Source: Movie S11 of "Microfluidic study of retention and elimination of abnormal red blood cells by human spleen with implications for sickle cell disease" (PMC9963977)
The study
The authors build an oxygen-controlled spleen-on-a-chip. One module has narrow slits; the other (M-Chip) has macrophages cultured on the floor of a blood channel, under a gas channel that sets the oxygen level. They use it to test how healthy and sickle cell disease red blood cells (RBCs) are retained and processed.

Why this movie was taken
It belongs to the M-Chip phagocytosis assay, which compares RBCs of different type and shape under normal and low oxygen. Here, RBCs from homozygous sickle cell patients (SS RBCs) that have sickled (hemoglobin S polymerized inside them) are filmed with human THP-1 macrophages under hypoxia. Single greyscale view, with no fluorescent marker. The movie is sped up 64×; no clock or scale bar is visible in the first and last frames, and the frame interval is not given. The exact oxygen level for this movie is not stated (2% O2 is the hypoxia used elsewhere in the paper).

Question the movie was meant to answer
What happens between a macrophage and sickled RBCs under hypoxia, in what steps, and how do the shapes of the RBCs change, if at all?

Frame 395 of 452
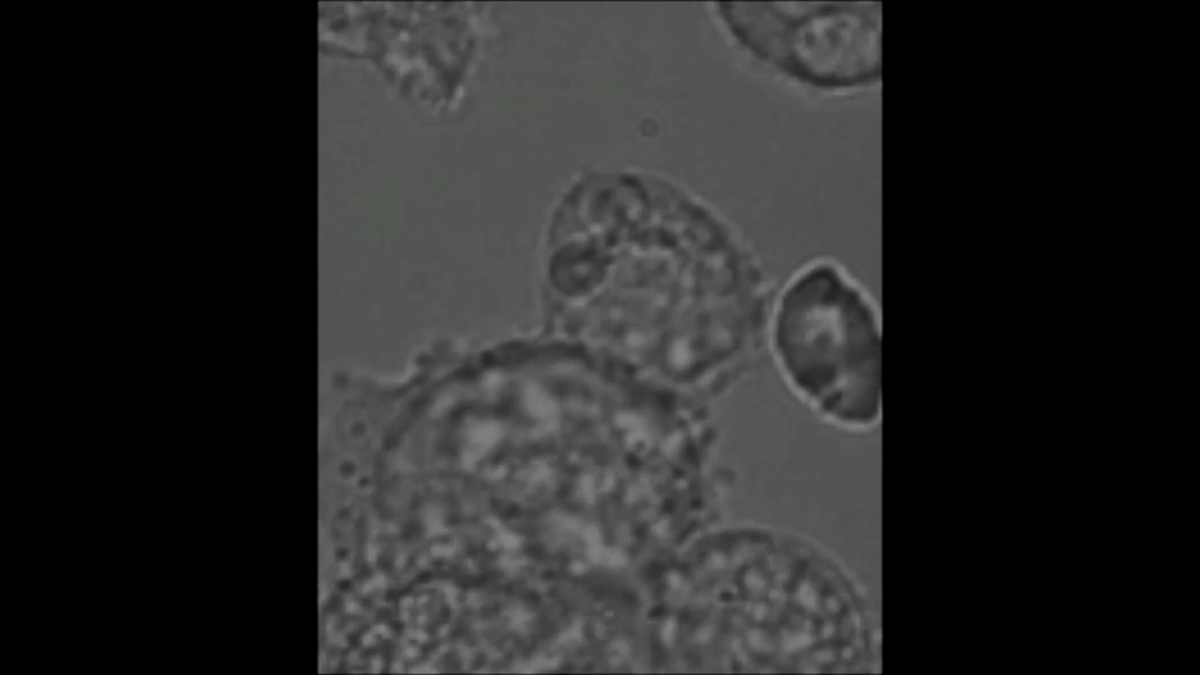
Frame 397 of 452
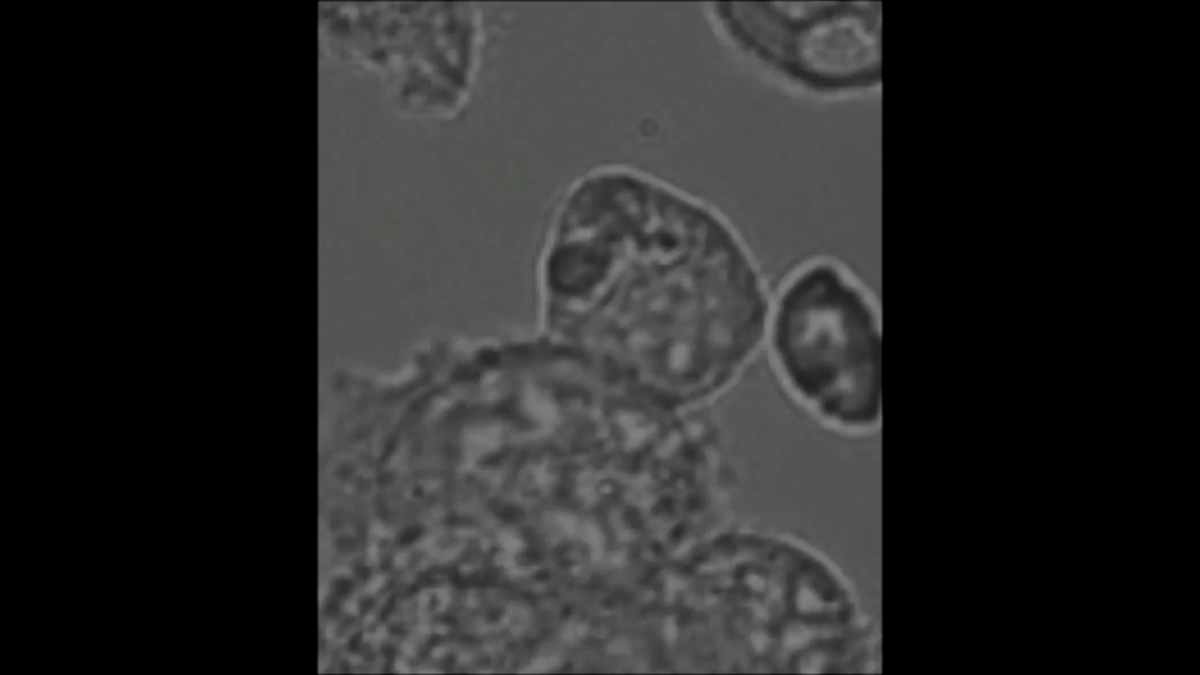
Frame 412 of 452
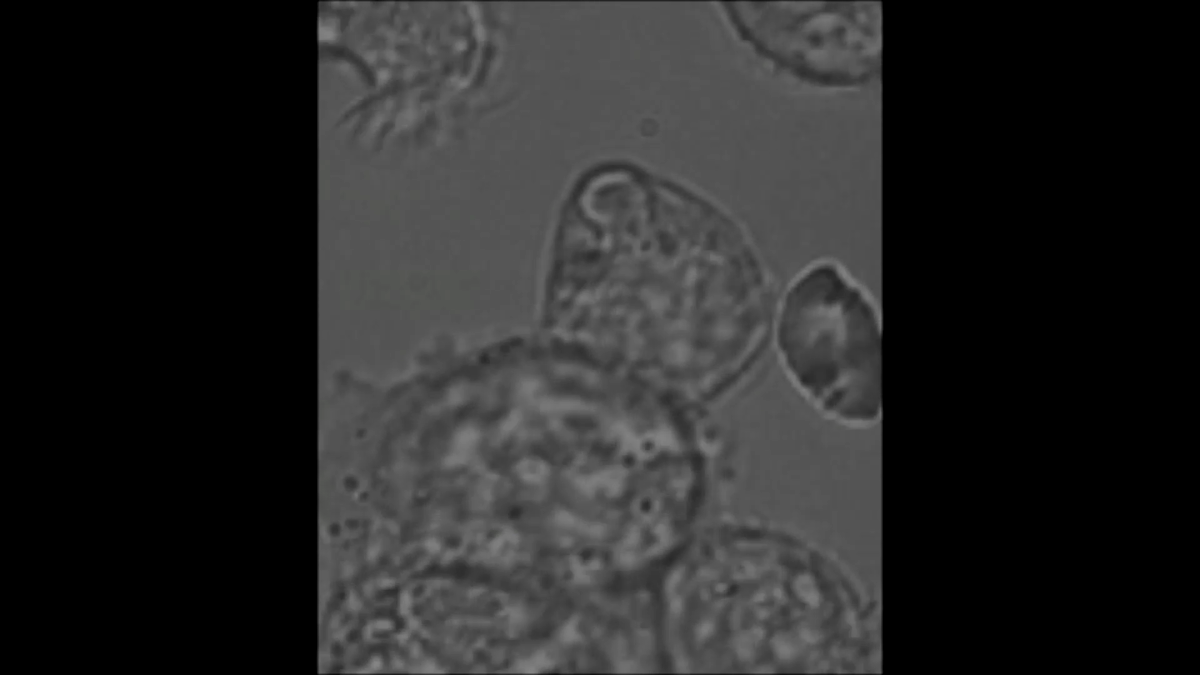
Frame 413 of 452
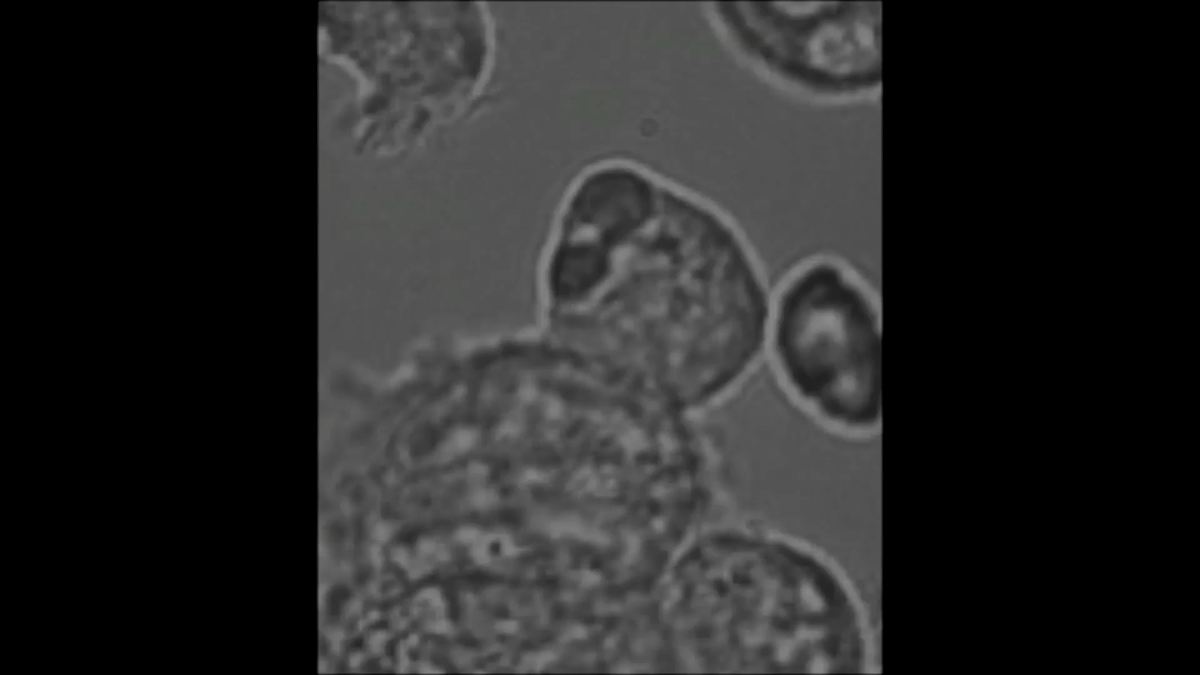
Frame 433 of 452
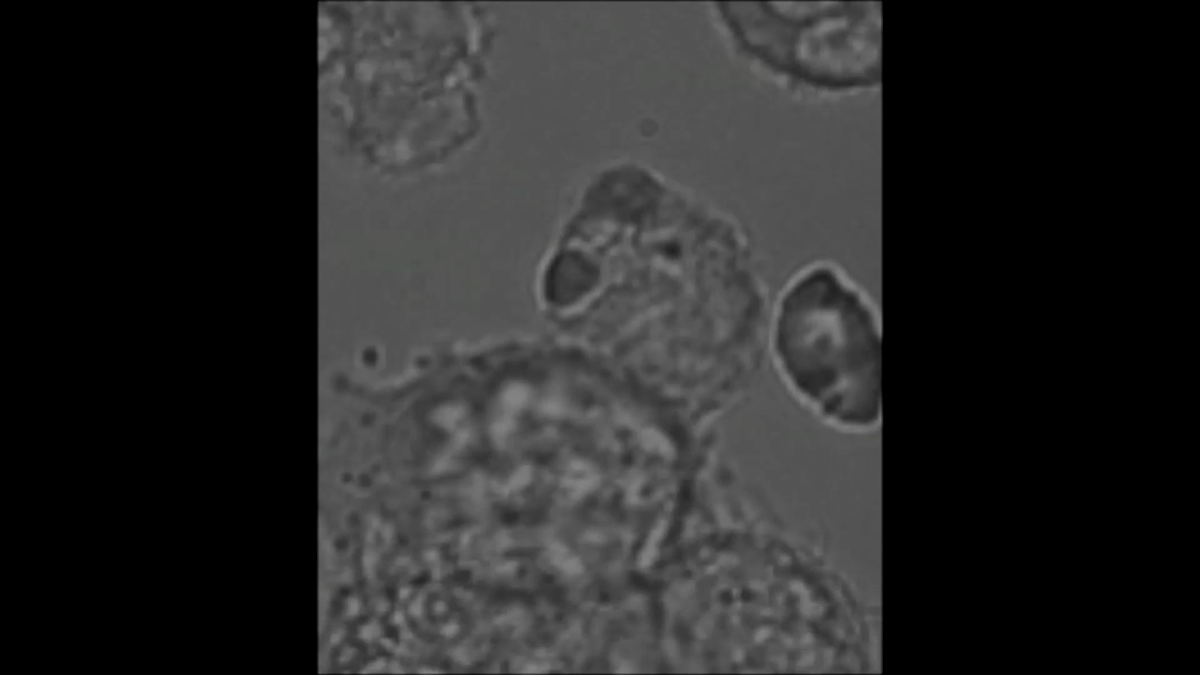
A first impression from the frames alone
The engulfed sickled RBC ends as two dense, unequal rounded bodies instead of one spindle. Seen: one elongated dense RBC at 335 becomes a wedge (361-373), then a compact body with a dark arc (386-399). At 413 there are two smooth dense bodies, which still stand apart at 438-451 with pale granular cytoplasm between them. The free plump RBC keeps its shape, so this is not a field-wide focus effect. Established: hemoglobin S stays stiff while polymerized, and macrophages can constrict targets strongly. Inference: the RBC was pinched or fragmented inside the lobe while still dense, i.e. mechanical processing before digestion. A folded dumbbell with an out-of-plane link is not excluded. The background does not predict fragmentation under continued hypoxia.

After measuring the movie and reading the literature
Swallowed sickled red cell becomes two round bodies
In one filmed case, a sickled red blood cell taken up by a human macrophage at low oxygen loses its spindle shape, is drawn into a dumbbell, and ends as two smooth dark bodies that look separate in the single focal plane, though a hidden link is not excluded.

First the limits: this is one cell, filmed in one plane. Whether the two bodies are fully severed, whether uptake was complete, and what the local oxygen was could not be tested.

The observation holds. At frame 335 the red cell is a single long body. From 364 its left end becomes blunt and dense while the rest thins, and by 378-395 a beaded neck runs toward the macrophage's cap. At 413-414 two smooth bodies meet at a dark waist; from 430 to 451 they stand apart. The cap body goes from darkness 10.0 at 386 to 21.9 at 451, close to its partner's 22.7.

Some measurements go against a clean story. The film is refocused at 396, 413 and 415, and the free neighbour also darkens strongly at 413-414, so the waist's darkness is inflated there. The left body's area falls from 3317 to 2445 px2, rises to 3001 at 413, and is 2541 at the end. The darkest route between the bodies fades to 1.6 at 430 but returns to 14.2 at 440 and 8.5 at 451, along the macrophage's margin, so a tether is not excluded.

The first reader's interpretation is half right. That both bodies come from one red cell is likely, since a neck joins them. That a still-stiff cell was snapped is not supported: both pieces are smooth and round, while the cell in Movie S13 stays angular. I infer softening, then squeezing or flow through a constriction; neither cause was tested.

Counts are sparse. None of 5 opened movies repeats it. Of four sickled cells shown in hypoxia after uptake, one formed two bodies; S13, S15 before reoxygenation and Fig. 5A did not. S15 breaks into joined lobes after reoxygenation, as the outside cell unsickles. S8 splits across the cup under normoxia, and S10's dumbbell heals.

The paper pictures this event undescribed: the last panel of Fig. 4C shows both bodies. The text calls Movie S11 type I, cells that formed phagosomes and fused as vesicles, and ties fragmentation to reoxygenation. Constriction of soft targets into dumbbells is known from PMC8585483. What remains is one unquantified case suggesting that reoxygenation may not always be needed; a labelled z-stack at fixed oxygen would decide.

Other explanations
1. Dumbbell still joined by a thin or out-of-plane link, about 35%. For: waist at 413-414; route darkness 14.2 at 440 and 8.5 at 451 along the outer margin; S15's lobes still joined at the end; S10's dumbbell re-merges. Against: the bodies move apart from 420 to 451 with a bright gap.
2. The cap body is not RBC material (vacuole, nucleus, organelle, second RBC), about 20%. For: the cap was pale until about 380, and the body sharpens with focus changes. Against: it ends as dark as the left body, a neck leads to it, and no second RBC is seen attaching there in the frames viewed.
3. Focus artefact making two bodies out of one, less than 5%. The two bodies persist over many frames of differing focus; focus does inflate darkness at 413-414.
4. Unnoticed reoxygenation, about 10%. For: S15 shows this kind of break-up on reoxygenation. Against: the neighbour stays at correlation 0.94-0.99 from 300 to 451 while S15's outside cell visibly unsickles. The S11 neighbour may be irreversibly sickled or non-sickled, so a poor reporter.
5. Split during cup closure (biting, as in S8), about 25%, overlapping with the best reading. The cap is not smooth until about 360-376, so uptake may have been incomplete.

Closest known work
PMC9963977 (opened, source): nearest. Same event pictured in Fig. 4C, and the same kind of break-up in Fig. 5D/Movie S15. What is left: fragmentation is described only upon reoxygenation, while here two bodies form without any visible sign of it (1 cell).
PMC8585483 (opened, passages): macrophages squeeze soft particles into dumbbells and attempt partial eating (about 14%) or pop them (about 24% on 1.4 kPa targets); popping about 1% on stiffer ones. Differs: gel particles that cannot easily be severed, at the cup.
PMC10094208 (opened, passages): review of macrophages in sickle cell disease; the passages returned do not describe splitting of an engulfed RBC.
PMC12716991 (abstract only): low target tension favours nibbling over whole engulfment.
PMC9813420 (abstract only): phagolysosomes end by tubulovesicular breakdown.

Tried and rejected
Two-from-one focus artefact rejected by persistence. The darkest-route test did not support severing: value rises again at 440-451. Blob thresholding merged the bodies with the macrophage edge; peak-picking returned edge peaks; both dropped. Ray contours were unreliable for the cap body at 420-426 and did not outline the whole spindle at 335-378, so no area balance is claimed. Tests the claim needs that could not be run: z-stack, membrane label, hemoglobin absorption, oxygen reading, actomyosin inhibition. Literature searches gave no closer paper.

